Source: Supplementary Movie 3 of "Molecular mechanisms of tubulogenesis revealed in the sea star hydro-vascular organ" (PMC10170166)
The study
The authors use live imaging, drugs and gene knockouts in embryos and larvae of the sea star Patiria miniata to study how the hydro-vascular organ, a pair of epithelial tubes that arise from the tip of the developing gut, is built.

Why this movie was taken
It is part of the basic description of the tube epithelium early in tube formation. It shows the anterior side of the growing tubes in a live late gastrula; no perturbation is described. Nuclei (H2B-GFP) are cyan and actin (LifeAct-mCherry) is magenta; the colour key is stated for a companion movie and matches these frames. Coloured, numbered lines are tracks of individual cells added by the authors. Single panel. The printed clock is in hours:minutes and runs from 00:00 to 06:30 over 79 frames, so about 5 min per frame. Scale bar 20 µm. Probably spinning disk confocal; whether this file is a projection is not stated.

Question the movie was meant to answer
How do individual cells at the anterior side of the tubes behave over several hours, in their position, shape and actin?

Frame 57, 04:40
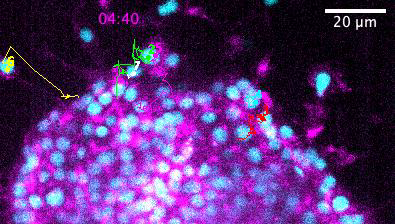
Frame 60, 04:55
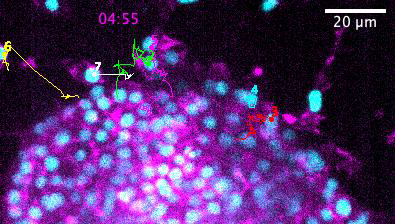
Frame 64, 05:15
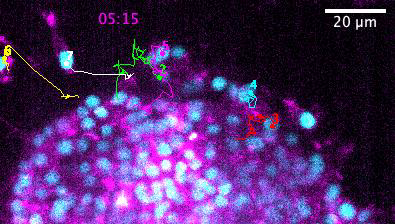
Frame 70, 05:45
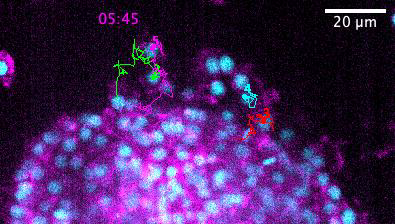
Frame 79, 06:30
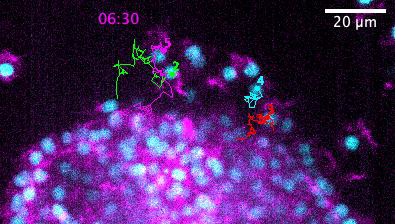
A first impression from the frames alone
The anterior group lifts as a cap that stays joined to the sheet near cells 3 and 4, unlike the single-cell exits on the left. Seen: from about 05:45 the outside nuclei form a curved row running from cells 5 and 2, through the unnumbered cells, down to cells 4 and 3. Cells 3 and 4 still meet the right flank. Beneath the row is a space poor in nuclei and actin, roughly 10 µm deep by 06:30. Cells 6 and 7 instead leave singly. Inference: this may be partial, collective delamination with a hinge, or a thin epithelial wall lifting over a new cavity. The notes called it a loose group separated from the sheet and did not consider a hinge. A focal shift through a curved surface could give the same picture.

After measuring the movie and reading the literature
Sheet sinks away below a sparse cell arc
Late in this sea star movie a loose arc of roughly nine cells sits above a nucleus-poor space, mainly because the epithelium below sinks away; this fits the cell-poor, laminin-covered bulge the paper already shows, and a hinged flap is not demonstrated.

No marker in this movie shows cell contacts or laminin, so neither a hinge nor an envelope can be proved. What can be checked is position.

The arc is real. Roughly nine nuclei lie anterior to the sheet late in the movie, curving down towards cell 4, above a region that loses nearly all nuclear and most actin signal.

'Lifting' is the wrong emphasis. The anterior edge of the epithelium moves about 19 um posteriorly between frames 40 and 79 while deeper nuclei hardly move. Of 14 nuclei tracked above or at the edge, none rose more than 3 um, 10 stayed and 4 fell. Only eight tracks span enough retreat to discriminate: four held their height and four, at the sheet's edge, fell. A fast rise during the regrouping at frames 67-70 could escape the linker, and cell 5 had risen earlier.

The hinge is not supported. The one pair concerned, nuclei 3 and 4, goes from about 6-8 to 10-13 um apart, beyond the usual spacing in the sheet. The row has 10-14 um gaps, and a chain seen at frames 66-68 breaks by 70. Thin processes could still connect cells.

The space is not plainly open blastocoel: high above the sheet the actin haze is two to three times the left control, though near the sheet glare may explain it.

Movie 8, a projection, repeats the separation: its edge retreats about 17 um below some ten scattered nuclei. It does not fully repeat the static cap: of eight tracks, two held, four rose and two fell, most rises coming after the edge had stopped. Movie 6 is weak or negative; Movies 1 and 9 cannot test it.

The paper already supplies the likely identity. It reports an anterior laminin protrusion lacking cells, with some cells in the laminin and others leaving. Figs 1e, 1h and 2l show such domes. Fig. 8a draws an empty laminin dome above tube cells placed further back, and Suppl. Fig. 1 says the precursors migrate from the tip onto the sides of the gut. My best reading is a few cells left in or on that dome as the epithelium moves away (0.6). Scattered EMT and tilt remain live rivals.

Seen: arc, space, retreat. Untested: laminin, contact, cause. What is left beyond the paper is timing in one movie, partly matched in a second; live laminin with a membrane marker would decide whether the dome forms by withdrawal.

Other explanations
1. Scattered single-cell EMT as the sole explanation (0.22). For: authors' reading; cells 6 and 7 leave singly; gaps and swaps; later rises in Movie 8. Against: arc persists under a smooth haze contour while the sheet recedes.
2. Hinged flap or coherent collective delamination (0.07). For: cell 4 stays near the right flank. Against: 0 of 14 tracks lift more than 3 um, gaps of 10-14 um, 3-4 distance grows, chain breaks. Thin processes between cells cannot be excluded.
3. Focus change or tilt alone (0.11). For: body passes from en-face to lumen-like section and the upper flanks also descend. Against: arc nuclei stay in focus, deep body does not shift, similar separation in Movie 8, described as a maximum projection. Needs a z-stack; not available.
4. Incoming mouth ectoderm: a dense sheet arriving later in Movies 6 and 8; the arc here is sparse and includes tracked tip cells. Rejected.

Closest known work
PMC10170166 (opened): same organ and stage; reports the cell-poor laminin protrusion, posterior migration of tube cells and cells leaving. Left as new: only the timing, the edge retreating about 19 um below a persistent loose arc (1 movie, partly a second). PMC9519887 (opened by passages): fly border-cell cluster detaches as a rounded group; here cells are spaced and no tether is seen. PMC6609679 (not opened, abstract opening only): EMT drives epithelial folding in flies. Searches 28-30, 35, 36 found no other sea star report.

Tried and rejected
Fixed-threshold actin margin was noisy on the right flank; half-maximum edge used. Spanning-tree spacing includes some overlay remnants. Glare control is inconclusive within about 10 um of the sheet. Whole-field drift rejected. My first claim that the whole cap holds its height was narrowed after tracking: 4 of 8 discriminating tracks in the main movie, and only 2 of 8 in Movie 8. An earlier 6.6 um value for the 3-4 distance was revised to 6-8 um.

